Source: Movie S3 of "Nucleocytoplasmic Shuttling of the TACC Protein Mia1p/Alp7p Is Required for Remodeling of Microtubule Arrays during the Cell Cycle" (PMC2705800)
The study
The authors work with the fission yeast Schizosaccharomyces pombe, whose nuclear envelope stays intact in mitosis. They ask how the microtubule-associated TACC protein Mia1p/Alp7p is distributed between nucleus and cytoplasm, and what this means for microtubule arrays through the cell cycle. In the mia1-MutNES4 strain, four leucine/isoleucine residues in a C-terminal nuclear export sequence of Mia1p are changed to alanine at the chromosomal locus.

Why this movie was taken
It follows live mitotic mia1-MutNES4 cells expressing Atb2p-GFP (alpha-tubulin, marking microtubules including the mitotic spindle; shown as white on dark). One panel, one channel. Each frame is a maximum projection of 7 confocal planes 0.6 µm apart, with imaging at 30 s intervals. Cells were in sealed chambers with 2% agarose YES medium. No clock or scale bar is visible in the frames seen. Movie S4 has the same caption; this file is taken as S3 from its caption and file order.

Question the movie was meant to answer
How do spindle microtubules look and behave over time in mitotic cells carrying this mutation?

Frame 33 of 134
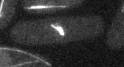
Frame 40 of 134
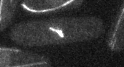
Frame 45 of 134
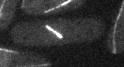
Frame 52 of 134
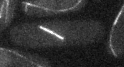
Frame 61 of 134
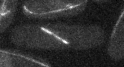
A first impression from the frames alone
The spindle opens or folds toward the same flank three times, and the early fork may be the same folded state as the later collapses. At about 16-20 min (frames 33-40) a thin arm and a thick body meet at an angle. The body's prong points to one side, the flank facing the upper neighbour and the cell's right end. In the first collapse (frames 91-96), bundles from the two ends meet at a hinge on that same flank. In the second (frames 115-118), they converge at a tip or bend there again. The notes treat the early shape as a fork or surplus polymer and the later ones as buckling. Random buckling should choose sides freely, so repeated folding to one side, through almost complete polymer loss, suggests a persistent asymmetry. Guesses include a third nucleation or attachment site, an unsegregated chromosome or nucleolus holding plus ends, or poles placed unevenly on the nuclear envelope. If frames 33-42 already show a folded spindle, much of the gain in length by frame 45 is unfolding rather than growth. Three events in projection could share a side by chance.

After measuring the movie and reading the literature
Failing yeast spindle folds twice toward one side
In one mutant yeast cell the spindle gave way twice (2 of 2 collapses) toward the same side in projection, but an earlier fork on that side looks like two bundles spreading from one pole rather than a folded spindle, and two collapses sharing a side could be chance.

What could not be tested comes first: why the spindle folds to one side. There are no depth data, no pole, kinetochore or envelope markers, no wild-type mitotic movie, and one cell with two collapses. The one proxy available, whether the fold points toward the cell centre, gave a mixed answer.

Fission yeast builds its spindle inside an intact nucleus. Here a mutant spindle collapsed, was rebuilt and gave way again. In 2 of 2 collapses, and in 1 earlier fork, tubulin signal lies mainly on the upper-right flank: 6157 against 1059 in frame 94 and 2204 against 74 in frame 115. The first collapse passes through a clear triangle of a direct strand and two arms, while the pole distance falls from 33 to 14 px in two frames. Measurements that weaken the bias: the fork's midline offset does not exceed the straight-frame range, frames 112-113 already lean to that flank while still straight, and ten remnant frames (96-106) score the opposite bend, probably through a trailing filament.

The proposed link between the fork and the collapses is not supported. Two tines share the lower pole and resolve as separate peaks in 6 of 12 frames, spreading from about 10 to nearly 40 degrees, while the direct line between poles stays bright. I infer a free bundle swinging about one pole, so the later gain in length is probably growth. Saturation keeps a fold possible.

The collapses start near a dim mid-spindle gap at 0.42-0.61 of its length, although the vertex of frame 94, read by eye, sits nearer 0.64. Hinging at a weak midzone is the simplest reading; the force that pulls the poles together is untested.

On the shared side, the cell centre lay 3-4 px toward the fold flank just before collapse 2, but only 0.3-0.9 px at the start of collapse 1 and on either side during the fork. Off-centre poles could therefore explain one collapse, not all episodes. Tilt was similar before both collapses, then turned during the second. Two events share a side half the time by chance.

The other mutant cell, in S4, shrinks to a spot and recovers without a hinge, with mixed bend signs. The source paper cites the movies for breakage but shows no side or hinge in Figures 3, 4, 5 or S1. The nearest opened paper, on CLASP mutants, already has unbundled microtubules and collapse. What remains new is a hinged triangle and a two-event hint of side in one cell.

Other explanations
For the shared side of the two collapses (shares sum to about 100%):
CHANCE, about 45%: two independent collapses share a side with probability 1/2.
OFF-CENTRE POLES, about 35%: tested with 26 frames. For: cell centre lies on the fold flank by +3.1 to +3.9 px in the straight frames 112-113 just before collapse 2 and by +0.9 to +4.6 in 114-119. Against: at the start of collapse 1 (frames 89-92) it is only +0.3 to +0.9, within pole-picking error, rising to +1.7 to +3.0 only once the fold exists (93-95); in the fork it runs from -1.4 to +1.1. So it may explain collapse 2 but does not predict collapse 1 or the fork. Spindle tilt to the cell was similar before each collapse (22-23 degrees in 87-88, 26-31 in 112-113), so the events may not be independent; but it turned to 61 degrees by frame 119.
PERSISTENT THIRD SITE (lagging chromosome, nucleolus, extra nucleation), about 10%: fits the vertex (94-95), faint filament (97-102) and tip (115). Against: no focus persists, frames 50-88 are essentially straight, and the early prong came from the lower pole. No marker; untested.
OTHER or projection geometry, about 10%.
For the fork: FOLDED AXIS FROM THE START, about 15%, with later gain by unfolding; weakened by the bright direct line and diverging tines, not excluded because of saturation. Splicing or focus artefact: unlikely, as shapes develop over successive frames.

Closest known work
Nearest: PMC6826280 (opened, passages): peg1/CLASP mutant has bundles leaving the poles in unsettled directions, weak pole-to-pole signal and metaphase collapse. Same classes as the fork and collapse, different gene; fold side not mentioned in the passages read. Left as new: only the hinged triangle and the shared side of 2 of 2 collapses in one cell.
PMC2705800 (source, opened): breakage in these movies, no geometry.
PMC6834199 (opened, passages): alp14 dis1 'breathing' and collapse, same TOG pathway; scored by pole distance.
PMC4222959 (opened, passages): kis1-1 dim midzone and collapse; other mutants bent in anaphase.
PMC9018073 (opened, passages): ase1-deleted anaphase spindles collapse through loss of overlap.
PMC1993828 (opened, passages): envelope mechanics, no collapse side.
PMC379261, PMC1087230: tried, not in the open collection.

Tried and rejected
Automatic pole picking (a check crashed, a check fragmented in frames 91-94) replaced by hand-picked poles. Bend sign is unreliable for the remnant in 96-106. Midline offset does not separate the fork from straight frames. Shortest-path contour is uninformative for the saturated fork. My earlier off-centre-pole argument rested on one frame; tested on 26 frames it holds for collapse 2 only. The folded-axis reading of the fork was judged less likely. S4 gave no repeat. None of the ten literature searches returned a paper on fold side, judging by titles and openings.

